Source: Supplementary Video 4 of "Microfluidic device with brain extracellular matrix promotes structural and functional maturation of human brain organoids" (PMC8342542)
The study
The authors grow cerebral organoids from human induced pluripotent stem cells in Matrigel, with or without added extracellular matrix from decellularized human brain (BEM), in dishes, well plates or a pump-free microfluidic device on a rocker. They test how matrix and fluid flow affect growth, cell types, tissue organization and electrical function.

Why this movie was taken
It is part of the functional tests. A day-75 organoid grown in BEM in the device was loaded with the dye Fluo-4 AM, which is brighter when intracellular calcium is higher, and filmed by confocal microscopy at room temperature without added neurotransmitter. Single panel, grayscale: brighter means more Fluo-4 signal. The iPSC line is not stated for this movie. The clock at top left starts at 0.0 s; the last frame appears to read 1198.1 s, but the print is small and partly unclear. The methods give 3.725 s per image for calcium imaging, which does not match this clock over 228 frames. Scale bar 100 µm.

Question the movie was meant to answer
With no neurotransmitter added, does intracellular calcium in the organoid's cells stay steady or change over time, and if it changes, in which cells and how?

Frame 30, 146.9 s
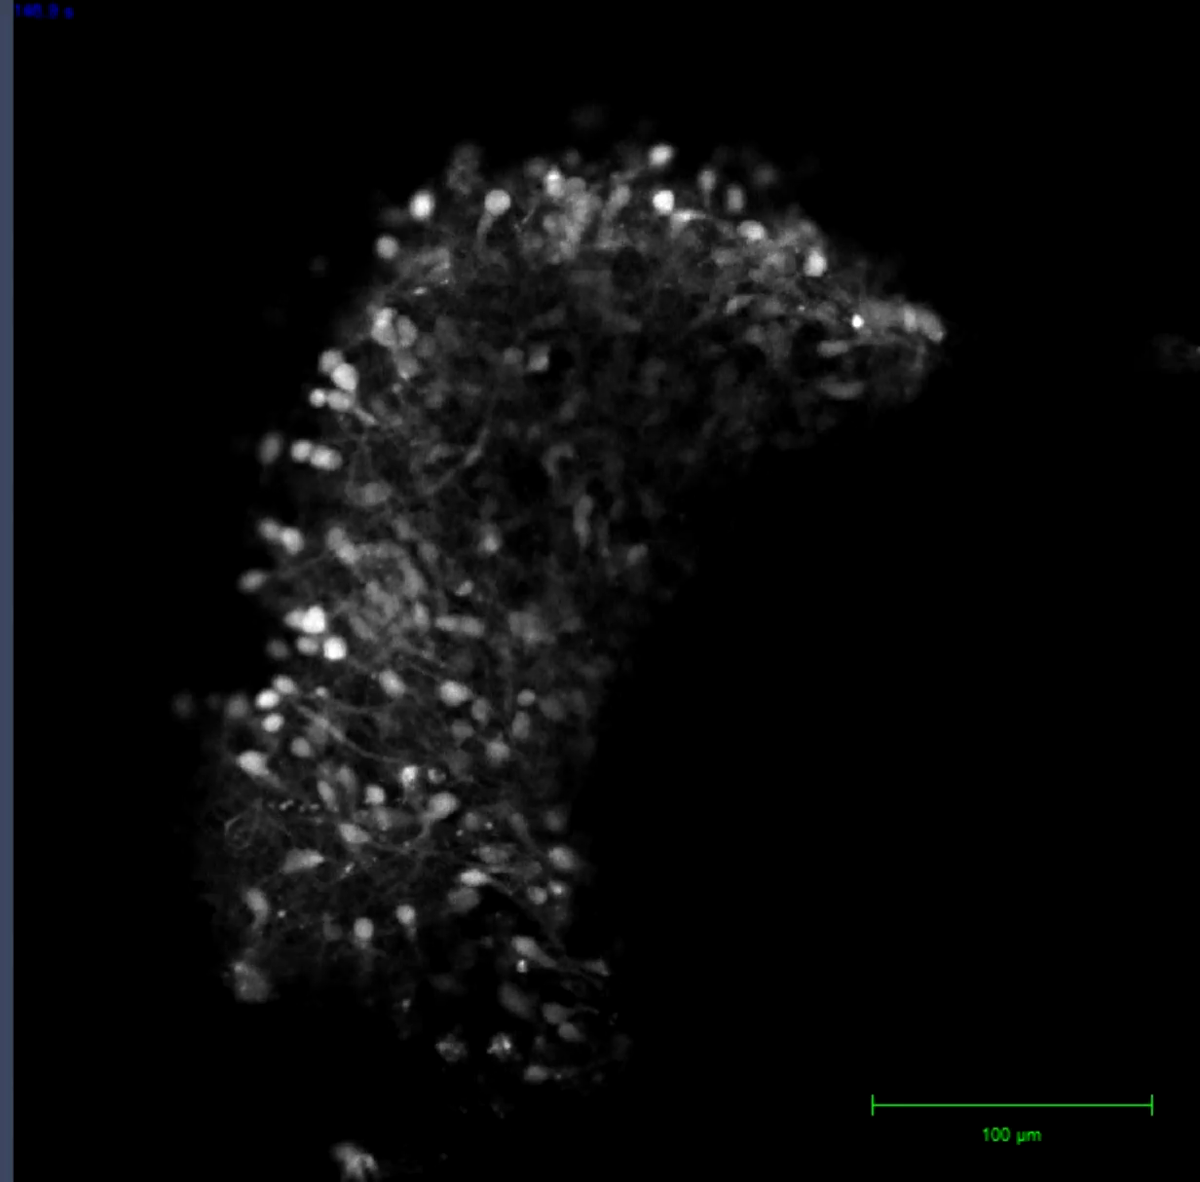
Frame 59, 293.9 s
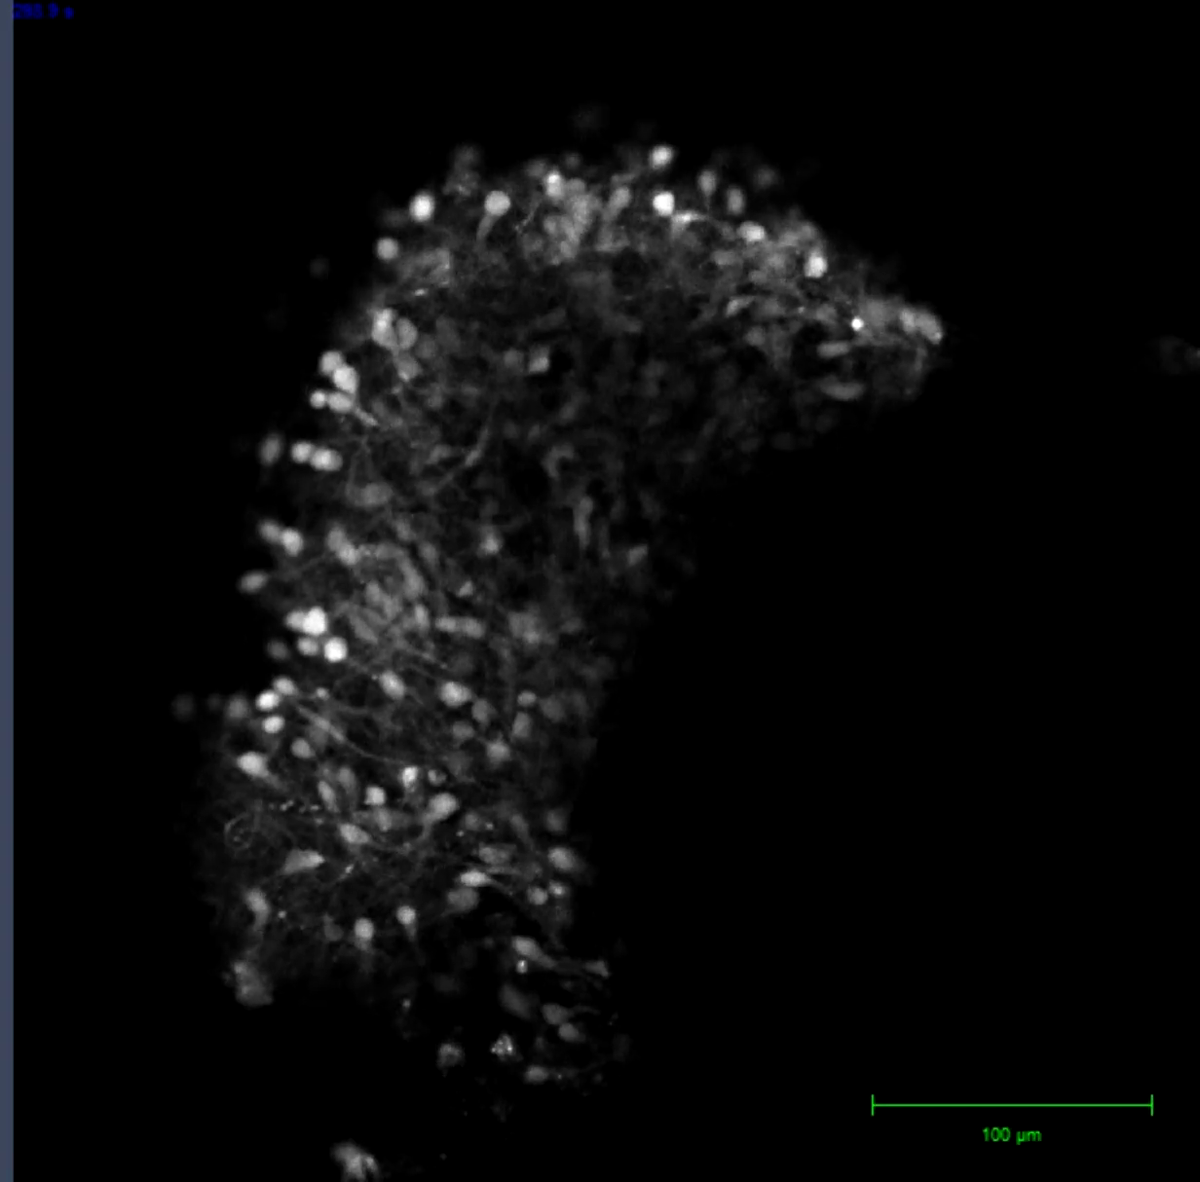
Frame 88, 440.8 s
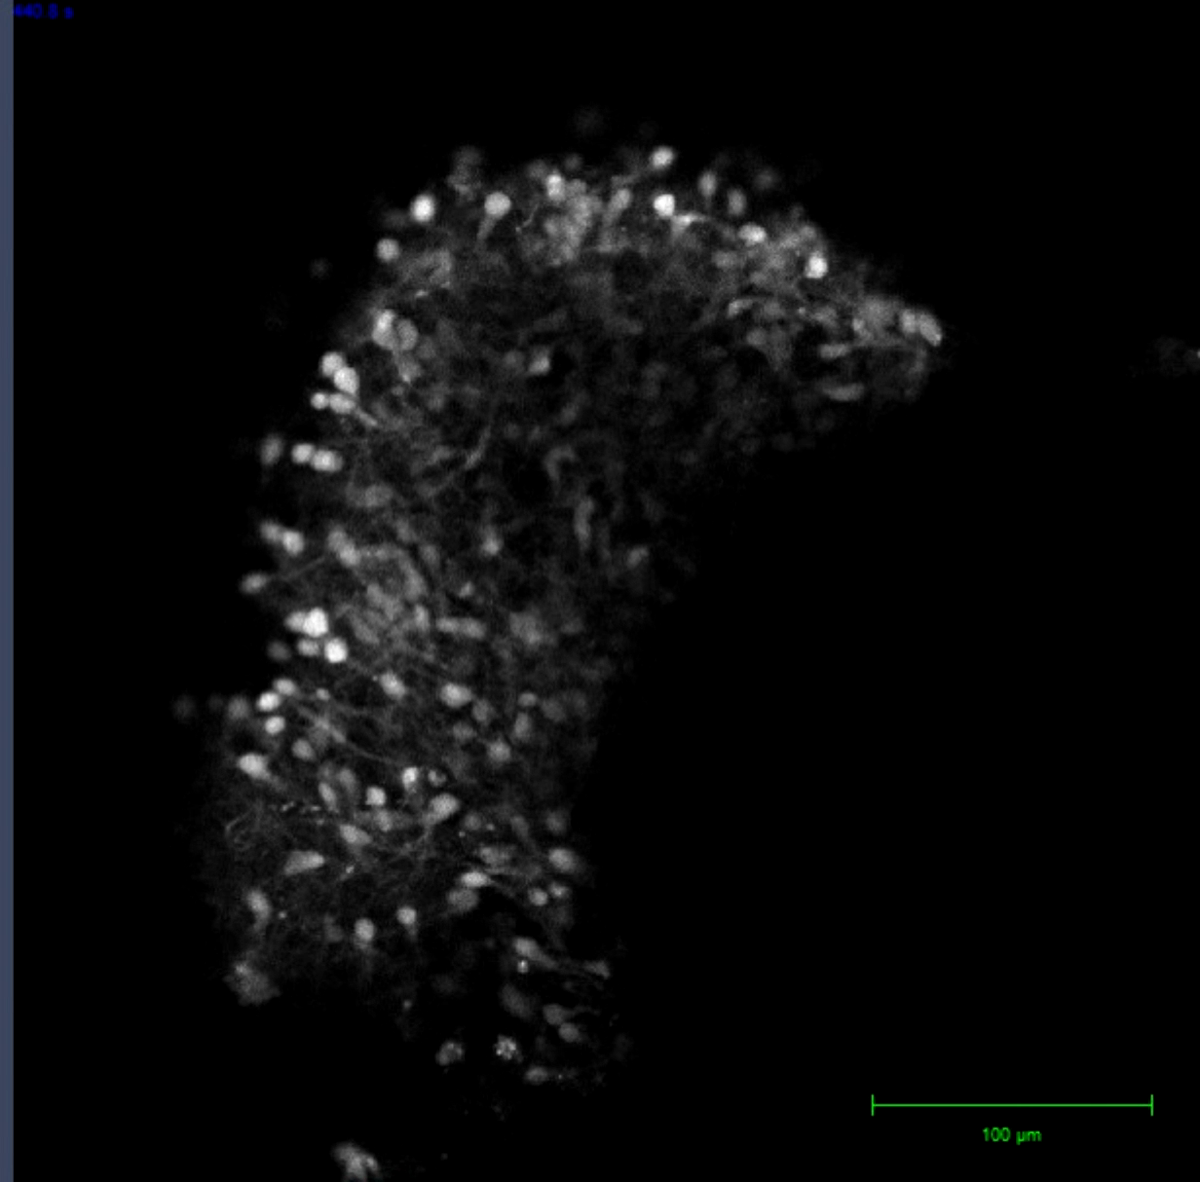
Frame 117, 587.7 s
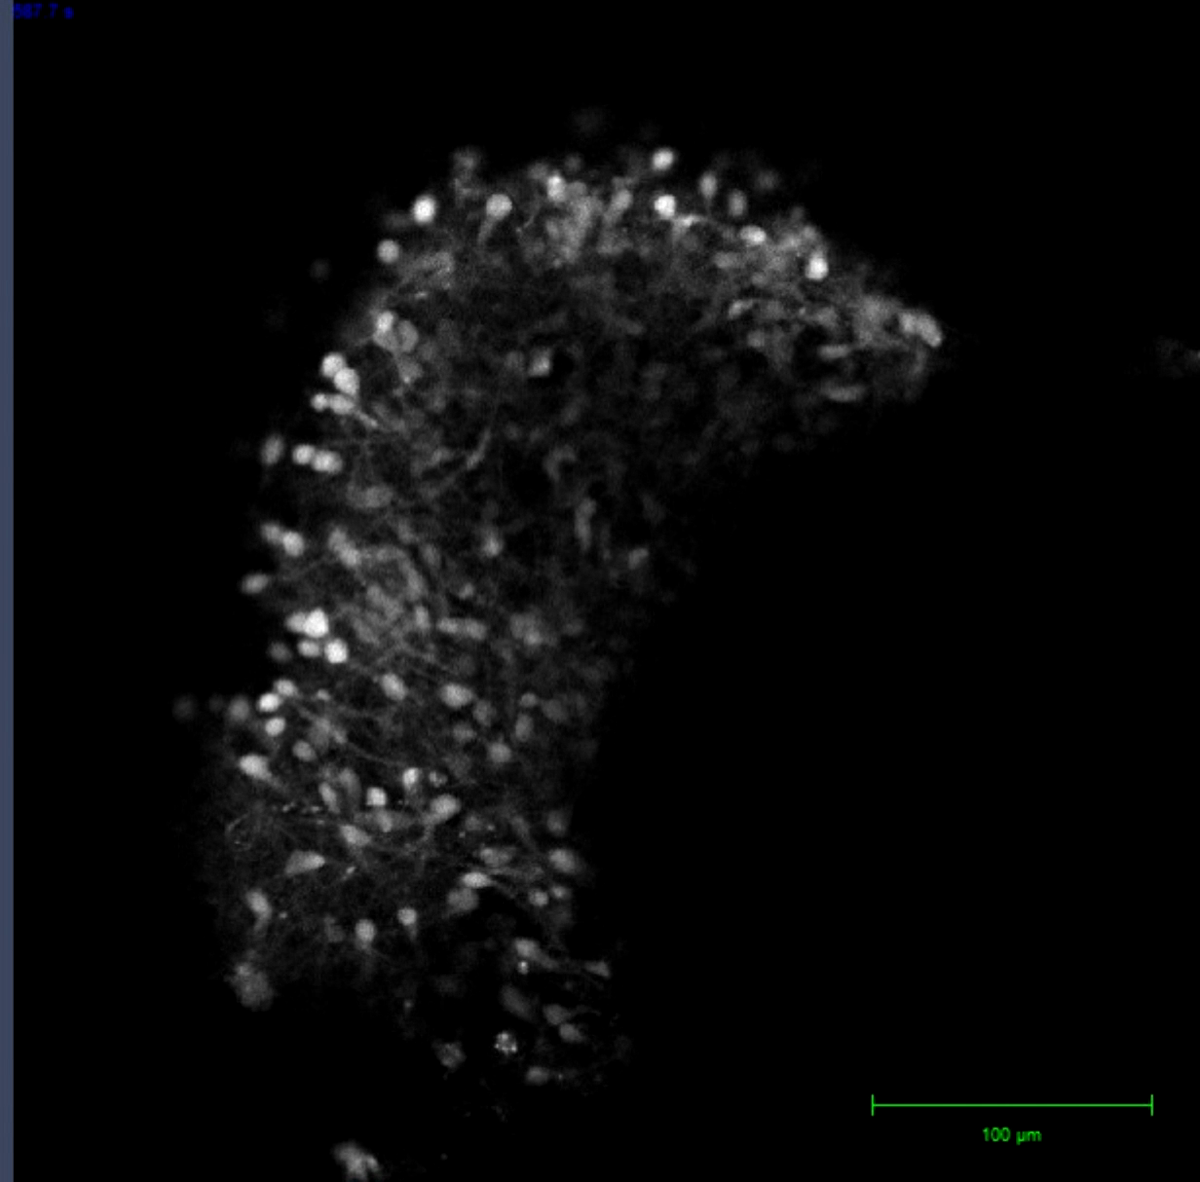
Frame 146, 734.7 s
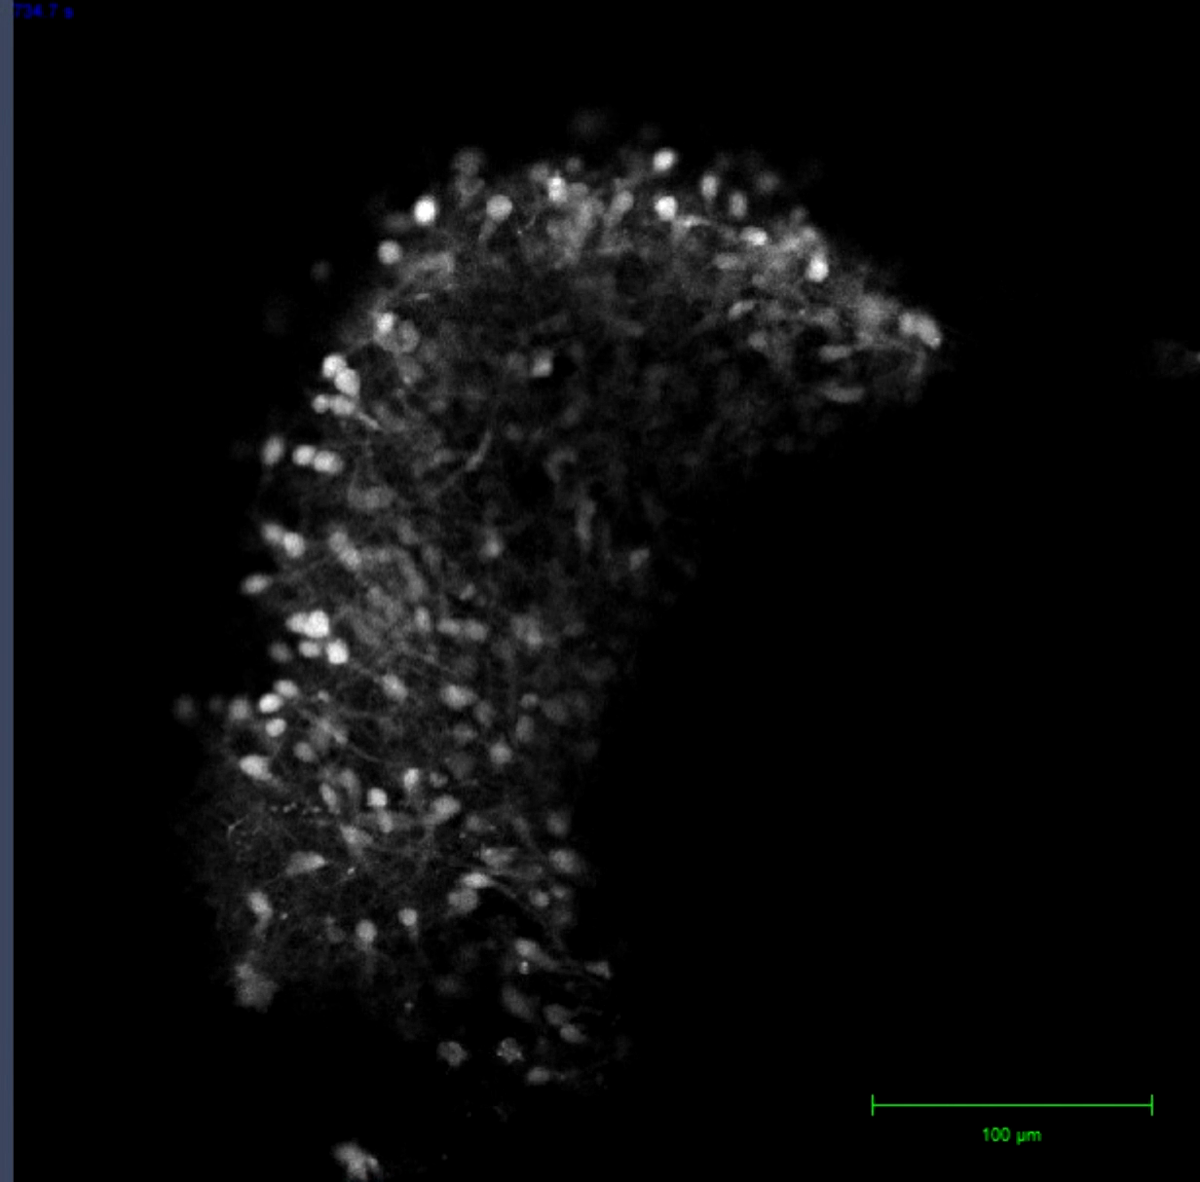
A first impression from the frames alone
One neuron-like cell fires repeatedly, with soma and process lighting together and no response in its neighbours. Frames (earlier notes): the soma brightens by about 20-26% within two images near 76, 471 and 942 s and decays over about 30 s. Its process brightens with it, followed for about 40 µm in the second event. Adjacent somata stay level. Knowledge: calcium entry through voltage-gated channels during a burst gives this shape. Inference: the cell is probably an intrinsically excitable neuron, or one driven by inputs too sparse to see, and it has no visible effect on its neighbours. Repetition in the same place makes focus change or noise unlikely.

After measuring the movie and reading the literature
One organoid cell flares repeatedly, already plotted
One cell in a lab-grown human brain organoid brightened with calcium four times in about 19 minutes, its thin process clearly joining in at least the first two times while most nearby cells showed no matching flare, and the authors had already plotted this same cell in their figure.

What cannot be tested comes first: nothing in this movie identifies the cell, blocks spikes or calcium stores, or resolves anything faster than 5 s. So cause and cell type stay inferred.

What is seen is real. One cell just inside the convex edge of this day-75 organoid brightens four times, at about 71, 470, 940 and 1094 s; the first reader listed three. Peaks are about 25, 28, 22 and 10% above the preceding level, reached in one or two images, with decay constants of 16-33 s. Of 243 ROIs it is the only one with three or more comparable steps. Focus, saturation and duplicate frames do not explain it.

Its thin process brightens in the same image. This is clear in 2 of 4 events, 5-12% out to about 30 µm and weakly to 40 µm; in the third it reaches about 20 µm and in the fourth it is marginal. Lines 6 µm to either side stay mostly in noise.

The neighbour claim needs narrowing. ROIs above z 3 number 1, 0, 0 and 0 of 43 within 50 µm, and 12, 0, 2 and 0 of 240 across the field. The 12 in event 1 count against isolation: the whole field was rising then, at the 97th percentile of null frames. Most of those are gradual ramps that began earlier and stayed up, unlike this cell, but two are less clear. Rises under about 4-6% would have been missed, and synaptic partners may lie outside the plane.

A neuron-like event, a burst or calcium-channel spike, is most likely (about 60%, inference). The paper's day-60 neurons fire trains and show rare postsynaptic currents. Against it, transients this slow occur in putative neurons and astrocytes and survive tetrodotoxin, and Fluo-4 AM itself promotes spikes in some neurons. Intrinsic drive and sparse input cannot be told apart.

The finding is published. The text says a few cells show spontaneous calcium spikes, citing this movie. Figure 7e puts ROI 3 on this soma; its peak-interval ratios, read by eye, are 0.46 and 1.18, as in the movie, and the trace continues beyond it. I could read only the legends of Supplementary Figs 9 and 18. The other three movies hold no calcium recording. The nearest outside paper, PMC6739638, reports individual, little-synchronized activity in organoids of days 76-104.

Left as new are the process and the neighbour count in one cell, both expected of a single excitable cell.

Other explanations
1. GLIAL OR PROGENITOR STORE RELEASE, about 23%. For: Fluo-4 AM prefers glia (abstract); a long single process also fits radial glia; slow transients (putative-neuron median 18 s) occur in neurons and astrocytes in striatum and survive tetrodotoxin. Against: rise in 1-2 images, not decisive at 5 s.
2. NEURONAL STORE RELEASE OR DYE-INDUCED SPIKES, about 13%. For: Fluo-4 AM loading gave calcium spikes in 18% of suprachiasmatic cells, under 3% with a protein sensor. Against: 20 µM there, 2 µM here; different tissue.
3. FOCUS, DRIFT OR DISPLAY, about 2%. For: field-wide rise around event 1, centroid shift up to 1.7 px. Against: events 2-4 have 0, 2 and 0 of 240 others above z 3; sharp onset and decay at one place.
4. DYING CELL, about 2%. Against: returns towards baseline, still active in the paper's longer trace.

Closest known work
PMC8342542 (opened, passages): same cell and same events, plotted as Fig. 7e ROI 3. Left as new: only the process brightening and the neighbour count.
PMC6739638 (opened, passages), nearest outside paper: intact human cerebral organoids at days 76-104 show spontaneous individual calcium activity with little synchrony. Same phenomenon and age; different culture and microscope.
PMC2835761 (opened, passages): Fluo-4 AM-linked calcium spikes in rat suprachiasmatic neurons; different tissue, 10 times more dye.
PMC3893197 (opened, passages): tetrodotoxin-resistant slow transients in striatal putative neurons and astrocytes; partly synchronous, different dye.
Not opened, abstract only: PMC11727817 (Fluo-4 AM prefers glia in slices); PMC12929537 and PMC6664352 (calcium in soma and dendrites with action potentials).

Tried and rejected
First full-resolution map ran out of memory; rerun at half size. The map's highest scores are flickering objects near the edge, not this cell; those below y 970 were left out of the ROI test, (466,160) and (462,190) remained in it. My first report said 242 other ROIs were asynchronous; that was too wide, since 12 of 240 rise in event 1. (606,554), +10.6% at event 3, is a dim fading cell with no rise at other events. (300,540) climbs slowly at another time. No soma-to-process delay resolvable. Figure ROI 2: a spot at (804,444) rises from frame 189, holds and falls by about frame 215, unlike the figure's brief peak, so I could not match ROI 2. Tried to view supplementary figure images: refused.

